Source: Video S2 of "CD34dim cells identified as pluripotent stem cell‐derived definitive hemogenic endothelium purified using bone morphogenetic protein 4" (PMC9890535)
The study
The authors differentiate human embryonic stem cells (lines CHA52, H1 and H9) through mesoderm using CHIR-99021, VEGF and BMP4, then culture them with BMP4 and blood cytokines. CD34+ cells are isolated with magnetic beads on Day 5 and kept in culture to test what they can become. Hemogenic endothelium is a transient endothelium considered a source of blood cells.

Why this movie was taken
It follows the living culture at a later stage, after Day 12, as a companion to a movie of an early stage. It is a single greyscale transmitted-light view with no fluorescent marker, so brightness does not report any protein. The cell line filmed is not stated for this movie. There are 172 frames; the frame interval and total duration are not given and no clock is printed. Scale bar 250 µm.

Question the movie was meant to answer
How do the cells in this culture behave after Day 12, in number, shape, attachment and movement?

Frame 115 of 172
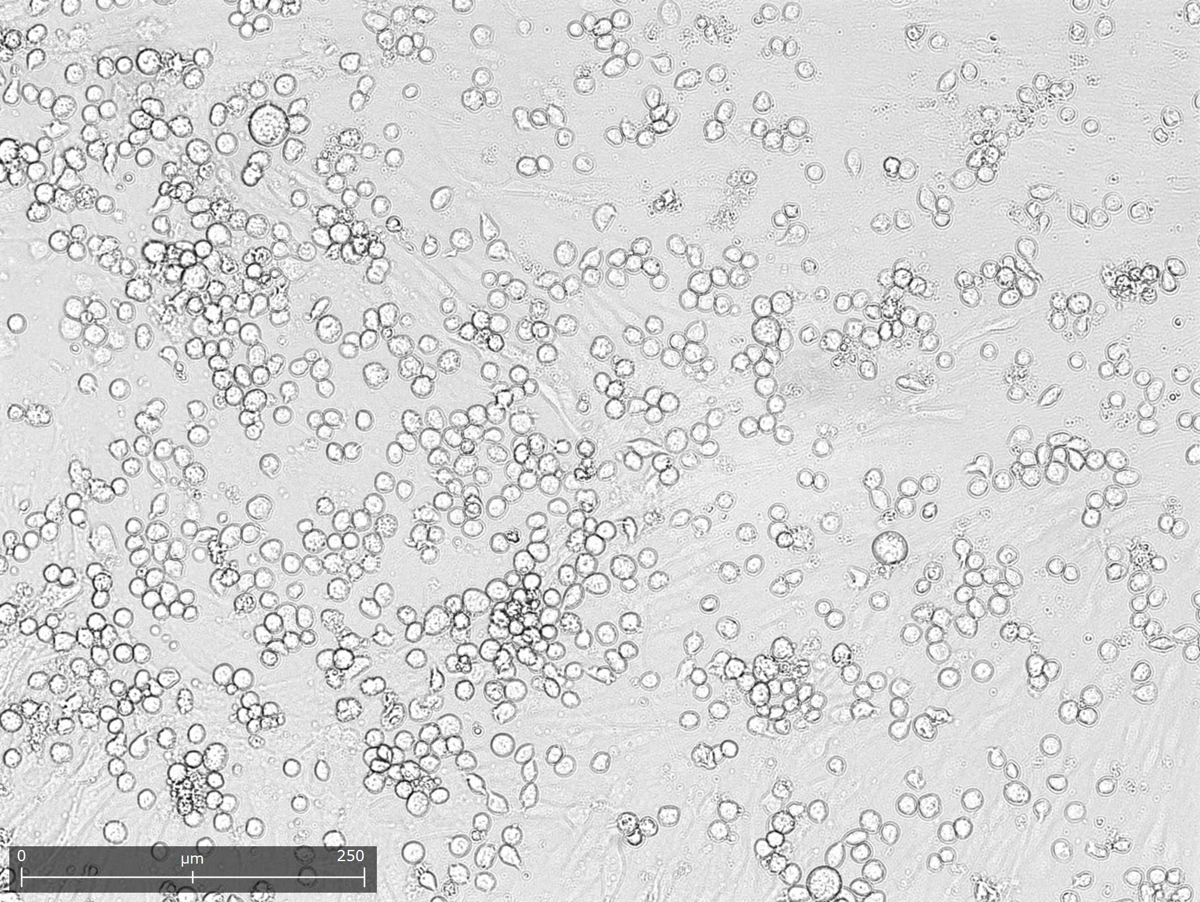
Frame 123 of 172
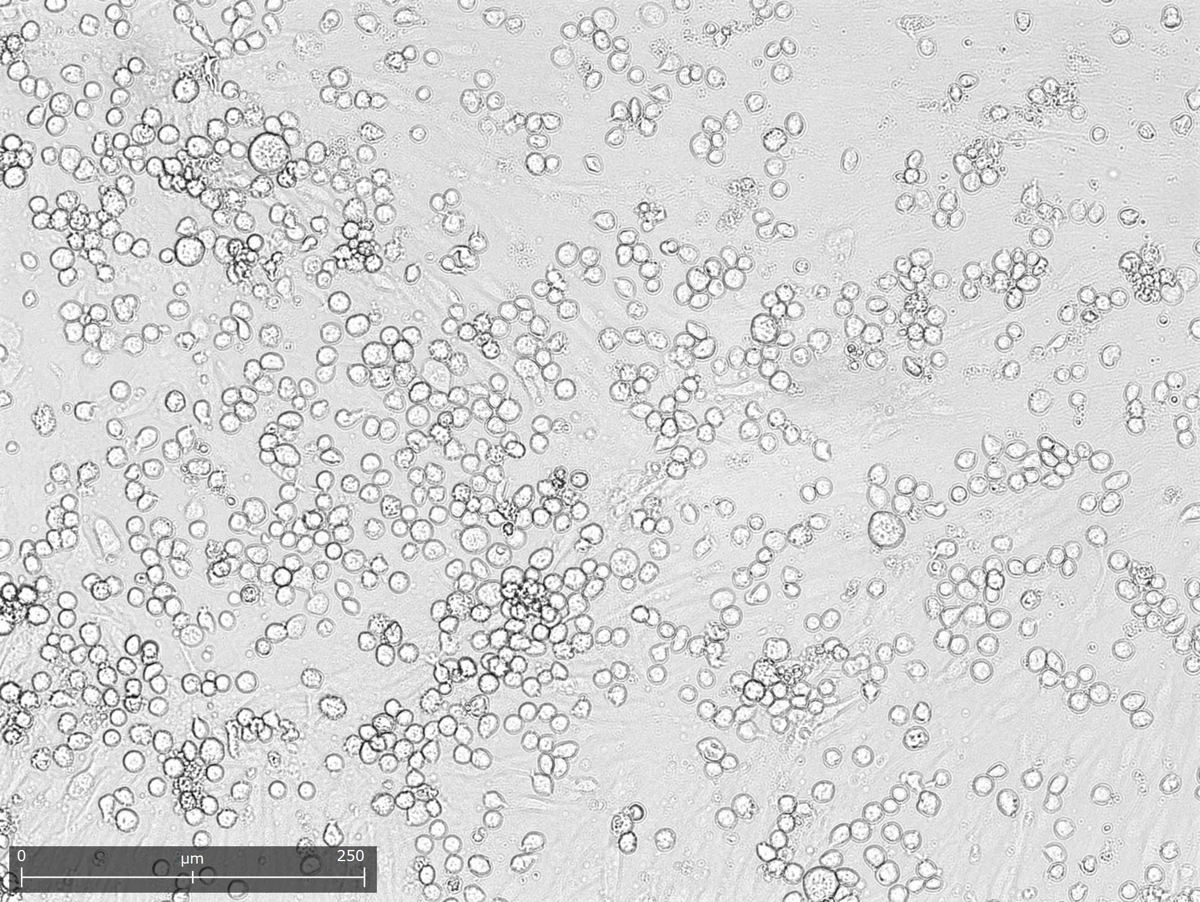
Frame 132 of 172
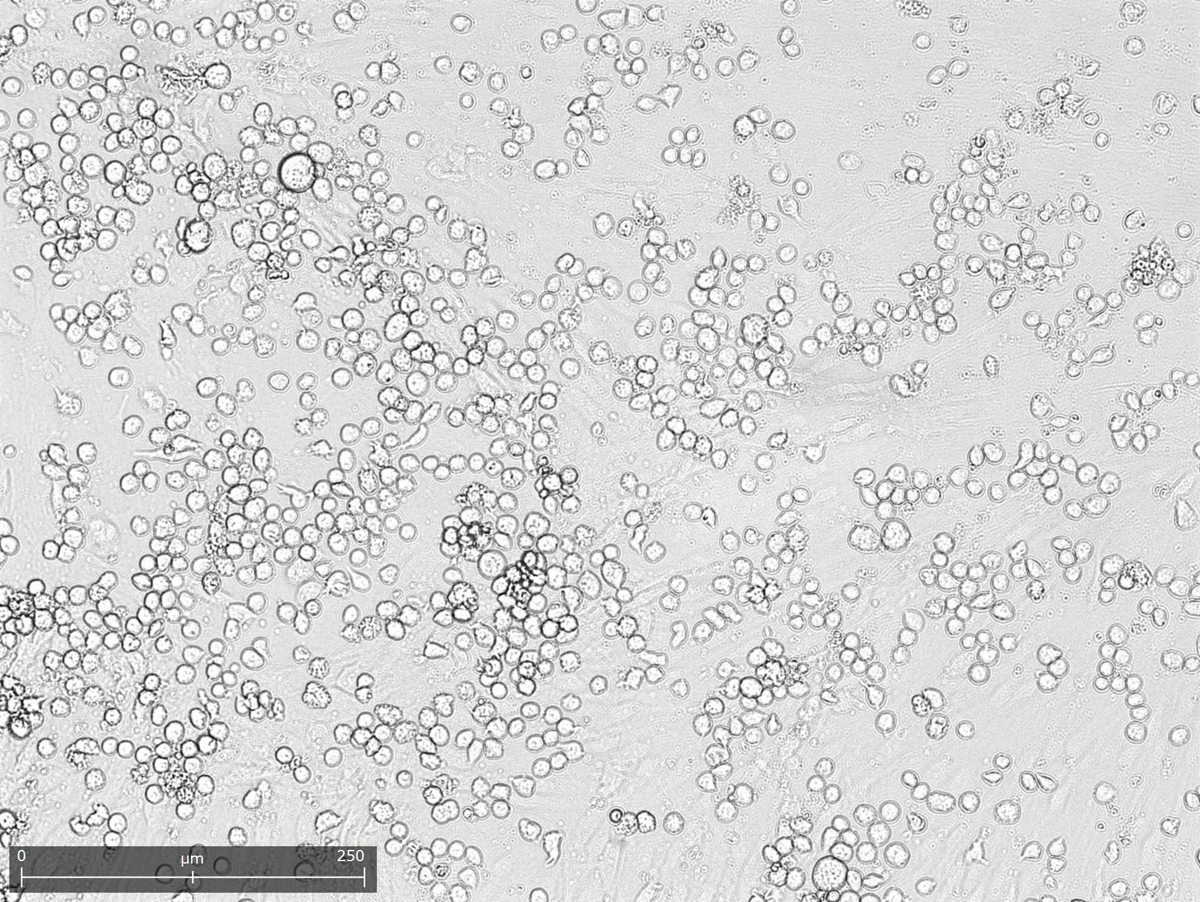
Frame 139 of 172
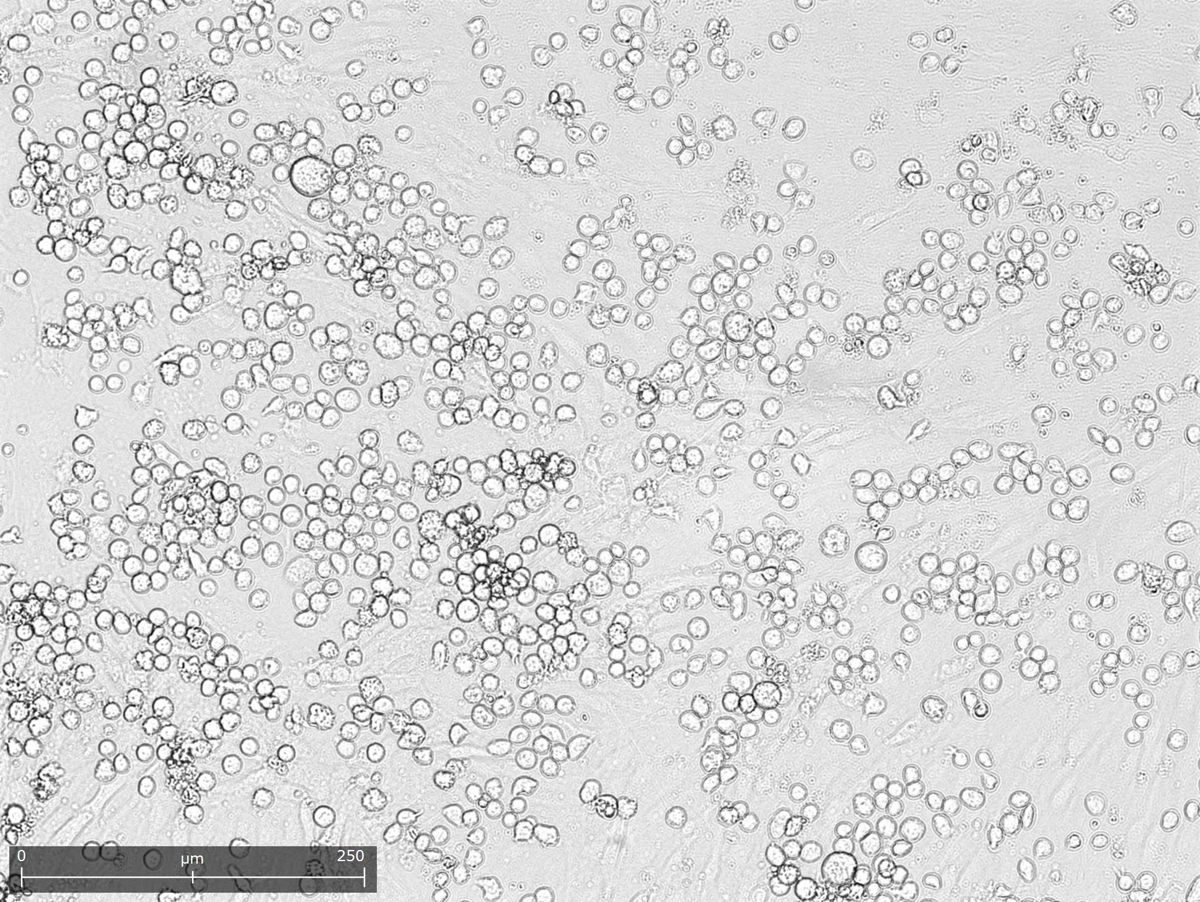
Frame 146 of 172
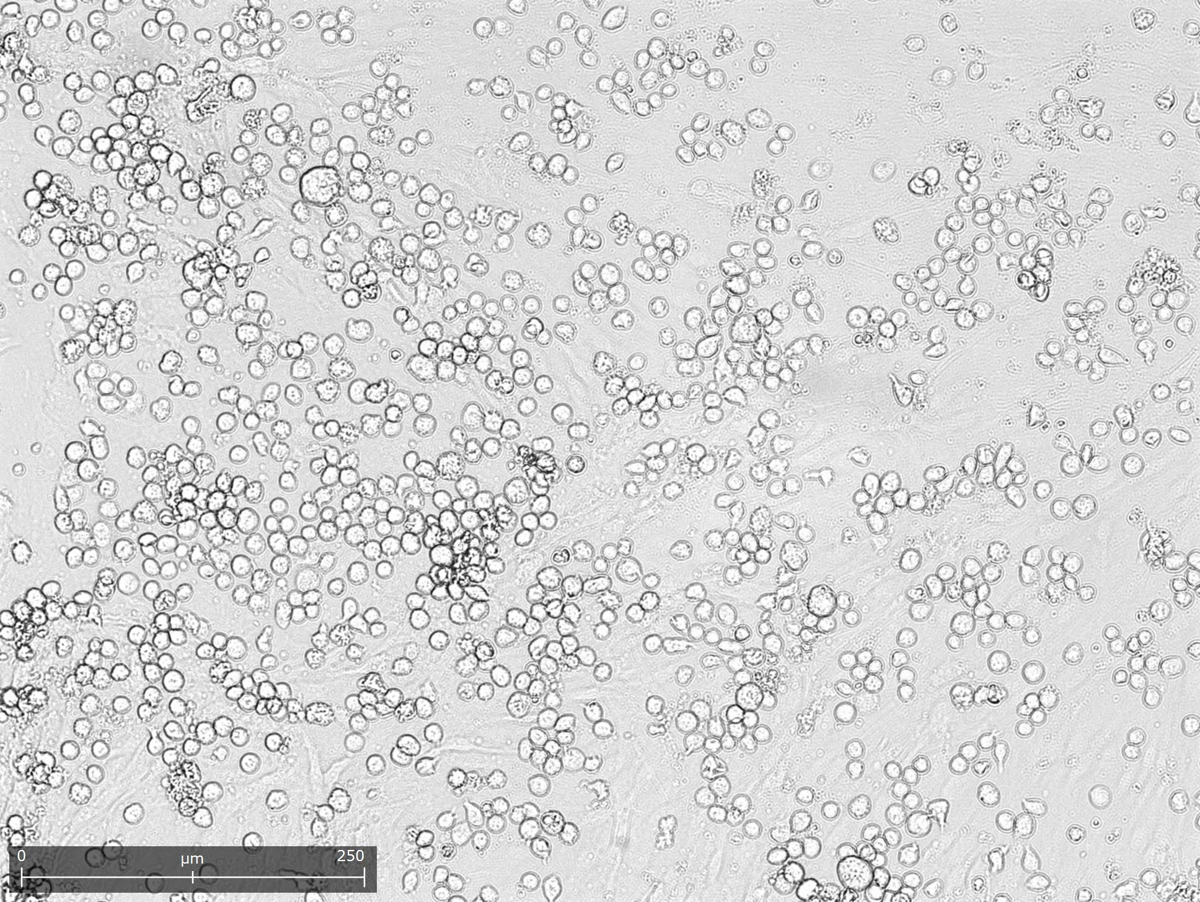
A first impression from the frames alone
Multipolar cleavage with partial re-fusion leaves two unlike large cells. Seen in frames: the cell becomes finely granular (124), shows about four lobes (125) and three bodies (126-128), and ends as two large cells (129 on). One is smooth and the other paler and granular. Inference: a multipolar spindle in an already polyploid cell, with some furrows completing and others regressing. The outcome differs from the upper-left giant, where all furrows fail. If the products inherit unequal chromosome sets, the different surfaces could reflect different fitness. An endomitotic cell that reduces its ploidy by dividing would be notable.

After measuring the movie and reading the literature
One giant cell splits three ways, partly re-merges
In a human stem-cell-derived blood culture, one giant round cell pinched into three visible bodies, two of which appear to have merged again, leaving two large cells that lasted to the end of the movie.

The deciding tests for mechanism, spindle and DNA reporters, cannot be run here: the movie is unlabelled. What follows is about shape.

The event is real. A giant cell right of centre, about 25 µm across, is single through frame 124, a several-lobed rosette at 125, three bodies at 126-128 and two large bodies from 129. Neighbours match one to one across the transition. Summed volume stays between 79% and 105% of the mother, and the larger product fits two of three bodies merged. This scatter, and a pale cap at 129-130, leave some room for a body hidden under its sister. No splice or focus jump was found.

Its outcome is the exception. Seven splitting episodes were seen in four giants: two in this cell, two in the upper-left giant, two in a bottom giant (both weak views), and one in movie S1. Only this one leaves two lasting large cells.

The same cell, followed through every frame, showed two overlapping bodies at 45 and was single again by 47, 80 frames earlier. An earlier failed division would double the centrosomes and favour a multipolar one. That is established knowledge applied by inference, and the order was seen in one of three S2 giants; the upper-left giant was already several-lobed at its first recorded split.

The proposed meaning is partly right. Multipolar cleavage with one separation undone is the best reading (about 75%). Whether a furrow regressed or separated sisters fused is untested. The idea that surface differences mark unequal chromosomes or fitness is not supported: the mother passed through a granular phase and recovered, and the granular daughter is smooth by 163-172. The intensity measure agrees only loosely: it falls from about 25-32 to 17-20, but returns to 23 at 170 and 172, and the mother's own 24-27 overlaps it. Each daughter is near half the mother's volume; that says nothing certain about DNA.

Identity is open. The paper reports CD41+CD45+ cells and Day 20 megakaryoblasts, and furrow regression is known in the megakaryocyte lineage, but mature megakaryocytes may form no furrow at all.

The source passages, Figures 4 and 5 and the supplement legends do not report such divisions; Figures 1-3 were not opened. The nearest paper opened describes tripolar mitosis with cytokinesis failure, often after an earlier failure; another shows polyploid cells going on to multipolar division. What is left as new is one example in this cell system.

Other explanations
1. Neighbour moved in or a cluster dispersed (about 3%). Against: one-to-one neighbour match and rough volume conservation.

2. The third body slid above or below its sister (about 15%). For: the pale cap at 129-130 looks like overlap, and the volume scatter is wide. Against: the smooth product measures 14-15 px in well-fitted frames against about 12 before, and no third body reappears in the frames viewed.

3. Detailed mechanism, fusion of fully separated sisters instead of regression of an open furrow (about 30%, within the main reading). Bright-field cannot separate them; in S1 three bodies stay distinct for about 11 frames before re-merging.

4. Blebbing or death (about 5%). Against: both products intact to 172.

5. Abnormal giant cells that are not megakaryoblasts (about 40% as identity). No marker.

6. Lasting difference between the products (below 5%). Against: the granular look fades.

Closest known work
Nearest opened: PMC13325660 (passages read). In MCF10A, tripolar mitosis with cytokinesis failure during or after it gives polyploid cells, and the paper notes that multipolar mitoses are often preceded by cytokinesis failure. Same: splitting three ways with failed separation, after an earlier failure. Differs: epithelial line, DNA measured. Left as new: one unlabelled example in human stem-cell-derived blood culture.

PMC6721694 (passages read): polyploid cancer cells from cytokinesis failure or fusion go on to multipolar division. Differs: heat-stressed cancer cells.

PMC3021501 (passages read): furrow ingression then regression in megakaryoblastic Dami cells; cites Geddis 2007, Papadantonakis 2008 and Lordier 2008 for megakaryocytes. Differs: no partly held multipolar split in the passages read. It states that more mature megakaryocytes may form no furrow, which counts somewhat against a mature megakaryocyte here.

PMC9957731 (passages read): multipolar endomitosis in giant cancer cells.

PMC2636893 (abstract only): ploidy reduction in hepatocytes.

From memory only, not found by search: Leysi-Derilou 2010, "Polyploid megakaryocytes can complete cytokinesis", which may already cover this case.

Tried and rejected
- Unequal fitness from the smooth/granular contrast: rejected, the contrast fades.
- Neighbour mistaken for a daughter: rejected.
- Splice, repeated frame or focus jump: none found.
- "Finely granular at 124" as a mitotic sign: not above earlier frames.
- Hough count of giants: false hits in clusters and at the lower edge, so no usable denominator.
- Automatic radius tracking: fails when neighbours touch; only well-fitted frames are quoted.
- Interior SD as a granularity measure: weak, since the smooth mother (24-27) overlaps the granular daughter (25-32). The visual change carries more weight.
- General rule "failed two-body split, then multipolar": not established, 1 of 3 giants.

